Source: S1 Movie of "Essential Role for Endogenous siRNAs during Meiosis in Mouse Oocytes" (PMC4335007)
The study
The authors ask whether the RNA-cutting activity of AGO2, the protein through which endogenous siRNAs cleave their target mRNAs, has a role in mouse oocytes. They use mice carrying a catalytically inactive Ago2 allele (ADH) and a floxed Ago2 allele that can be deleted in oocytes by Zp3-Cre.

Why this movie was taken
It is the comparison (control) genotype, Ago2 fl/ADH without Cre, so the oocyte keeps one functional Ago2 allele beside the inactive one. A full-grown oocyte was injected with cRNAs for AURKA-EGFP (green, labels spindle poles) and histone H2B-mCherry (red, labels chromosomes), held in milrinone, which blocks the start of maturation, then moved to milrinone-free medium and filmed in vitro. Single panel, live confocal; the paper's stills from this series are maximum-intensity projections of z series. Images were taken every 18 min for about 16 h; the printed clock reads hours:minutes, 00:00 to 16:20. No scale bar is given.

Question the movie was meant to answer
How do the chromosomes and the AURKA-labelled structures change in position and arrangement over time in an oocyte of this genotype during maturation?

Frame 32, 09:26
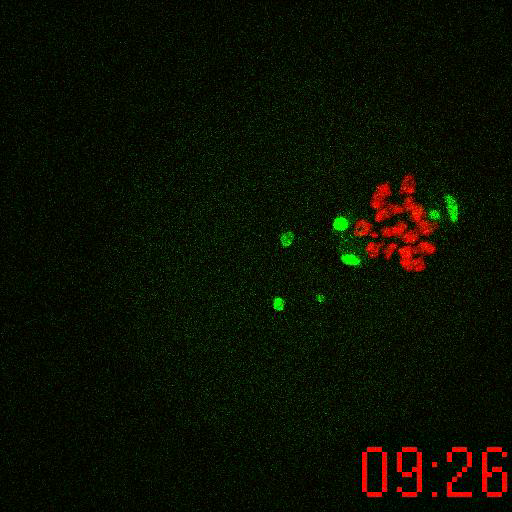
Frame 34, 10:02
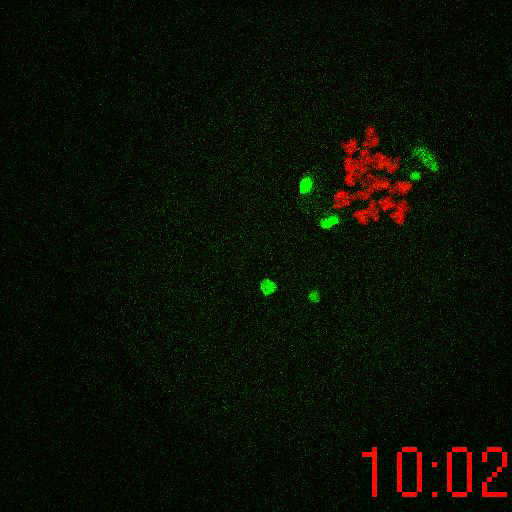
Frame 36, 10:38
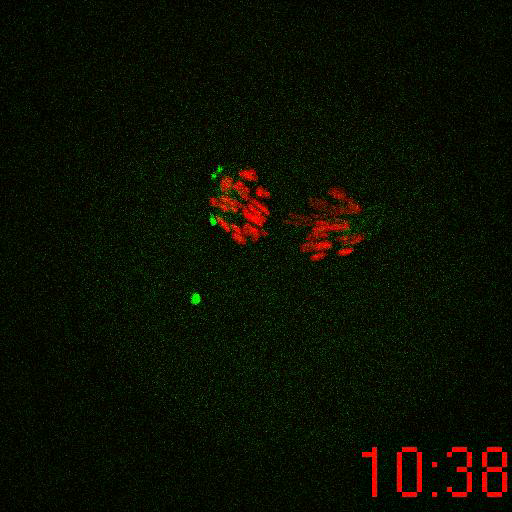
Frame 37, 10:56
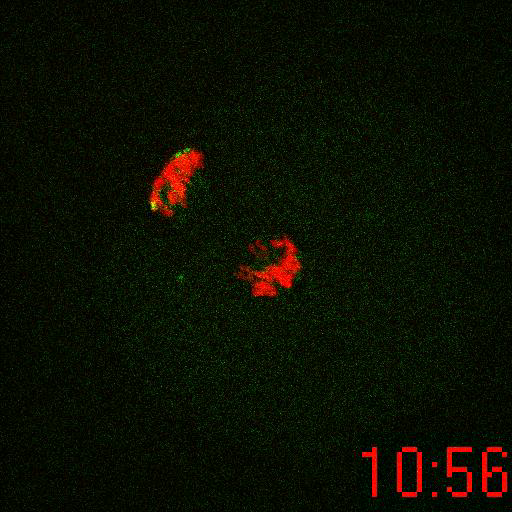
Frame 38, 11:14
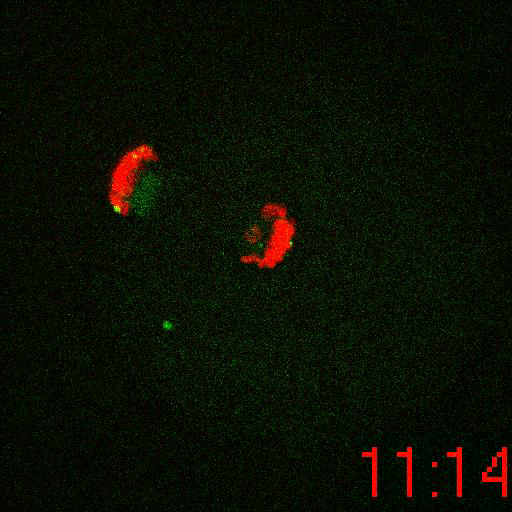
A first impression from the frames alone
The polar body forms on the side opposite the cortex the spindle had faced, and the formerly inward two-cluster pole seems to lead. Seen: from about 05:30 to 10:02 the spindle is strongly off-centre, and its unpaired AURKA pole faces the nearby cortex. At 10:38 the two chromosome sets lie near mid-cell. By 11:14 the leading set bulges from the opposite side. At 10:38 the leading set has two AURKA specks on its outer face and the other set a faint mesh. This matches the previously inward two-cluster pole and the previously cortical broad pole, so the poles probably did not swap ends. Known: a mouse meiosis I spindle usually moves along its long axis to the nearer cortex, and the leading pole enters the polar body. Inference: the oocyte may have changed its extrusion side at anaphase onset, perhaps because actin or cytoplasmic flow at the first cortex was not polarized. The main alternative is rolling through depth, because a cytoplasmic focus shifts similarly between 10:02 and 10:38. A simple half-turn would, however, bring the cortical pole out first. The notes treat relocation and extrusion separately and do not state this reversal.

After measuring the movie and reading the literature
Egg's division spindle seems to change sides
In one control mouse egg (the only one filmed through division) the division spindle sat close to one edge for hours and then its previously inward end was pushed out at a different edge, but a flat projection cannot tell whether the spindle changed sides or the egg rolled.

The test that would settle this, following both poles through the original z stack, cannot be run here, and a rotation test on the projected positions did not exclude rolling. The claim rests on one oocyte, the only one of three filmed that divides.

A mouse oocyte usually brings its first meiotic spindle to a nearby cortex, and the leading pole enters the polar body (established knowledge). In this control the chromosomes lay 101-121 px from the centre of a 180-px-radius oocyte from 04:20 to 10:02. The unpaired AURKA pole was 153-175 px out from 09:08 to 10:20. Projection can only shorten that distance, so that pole truly was near the surface. By 11:14 one chromosome set was at 179 px elsewhere, while the other was at 28 px. The exit is about 154 degrees from where the outer pole faced at 08:14, but about 111 degrees from where it lay at 10:20.

The formerly inner pole very probably led. Its two bright clusters, about 41 px apart, are matched by two speck groups about 49 px apart on the leading set, which can be followed into the polar body. The axis turned about 34 degrees in projection; a swap would need about 146.

Whether the spindle changed side relative to the cell is less certain. The shift did not begin at anaphase: from 09:08 the spindle moved 48 degrees around the cell while its axis turned about 9, so flat spinning fails. But a 39-degree rotation with free depth fits the spindle landmarks to 2.5 px, with nearly as many parameters as values. Fits including cytoplasmic foci are poorer (5.9-11 px), yet the foci move on their own. At the critical interval the outline jumped by two independent measures and a focus moved in a similar direction to the spindle. Rolling with an obliquely lying spindle would need lengths of at least about 156-168 px at 09:44, against 146 px for the later MII spindle in projection: strained, not excluded. I put a real change of side at about 50% and rolling at about 40%. The actin or flow cause is untested.

No anaphase was seen in the two mutant movies, so repetition cannot be tested. Fig. 3C-E prints the same sequence without comment. The nearest result I opened is light-induced reversal of spindle direction in 5 of 7 oocytes, with either pole able to lead in controls; movement after anaphase onset is also known. What would be new is a spontaneous switch after hours near one cortex. It remains a single candidate.

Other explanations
(a) Rolling through depth of an oocyte whose spindle lay obliquely under an upper or lower cortex, inner pole also near the surface (about 40%). For: outline jump by two methods, co-moving focus, 2.5 px rigid fit for frames 31-35, inner-pole depth unknown. Against: if the inner pole's 3D radius was 140-160 px, the pole-to-pole length must be at least 156-168 px in frame 33 (129 projected), and a retained set kept at radius 140-160 px needs at least 172-182 px separation in frame 38 (156 projected). These are only moderately above the 146 px projected MII spindle in the same cell (frame 53, from a check positions), so this strains the rival but does not exclude it. Rolling plus some real migration is also possible.
(b) Half-turn with the same cortical pole leading, or a pole swap (about 5%). Against: about 34 deg projected axis turn, two-speck pattern leads.
(c) In-plane rotation of the whole oocyte alone (about 3%). Against: axis and radial angle uncoupled.
(d) Splice, drift or different oocyte (about 2%). Against: continuous structures, steady background, outline-corrected positions, same sequence in Fig. 3C-E.
(e) AURKA overexpression or light damage as a cause of an odd path: untested; no uninjected control was filmed.

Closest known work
Nearest: PMC6959240 (opened, passages): light recruitment of FMN2-C to the leading pole made the meiosis I spindle stop and move the opposite way in 5 of 7 oocytes, and in light controls either pole led about equally often. Same: a mouse meiosis I spindle can reverse so that the other pole leads. Left as new, if real: an apparently spontaneous switch, after hours near one cortex, ending in extrusion at another cortex.
PMC6168559 (opened, passages): spindle displacement of about 8-9 um after anaphase onset; after myosin inhibition many centrally dividing spindles moved all the way to the nearest cortex. Same: large movement after anaphase onset. Differs: no departure from a cortex already approached. Here the projected midpoint moved about 140 px from frame 35 to 38 (about 31 um on my assumed scale, any rolling included).
PMC7341875 (opened, passages): about 8-fold speed increase for about 10 min after anaphase onset; 77-90% of spindles at or close to the cortex by anaphase. No side change in the passages read.
PMC7054987 (not opened; search opening only): active diffusion centres large objects in prophase and meiosis I.

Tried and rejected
Free-radius outline fit: radius unstable (144-201 px), replaced by fixed radius. Cytoplasmic foci as fiducials: they move on their own, merge and fade, so they cannot cleanly separate rolling from flow. Red brightness as depth cue: 380 vs 276 at frame 36 but 346/319 and 311/318 at frames 37-38, not decisive. Rigid-rotation test: did not exclude rolling for the spindle in frames 31-35. Earlier hand estimates of the lengths rolling requires were replaced by computed bounds, about 168-182 px instead of 185 px at frame 38, which makes rolling more tenable than I first wrote. Abrupt change at anaphase: rejected, sideways shift by 09:26. Ten searches found no report of a spontaneous side switch; coverage is incomplete, so this is weak evidence.

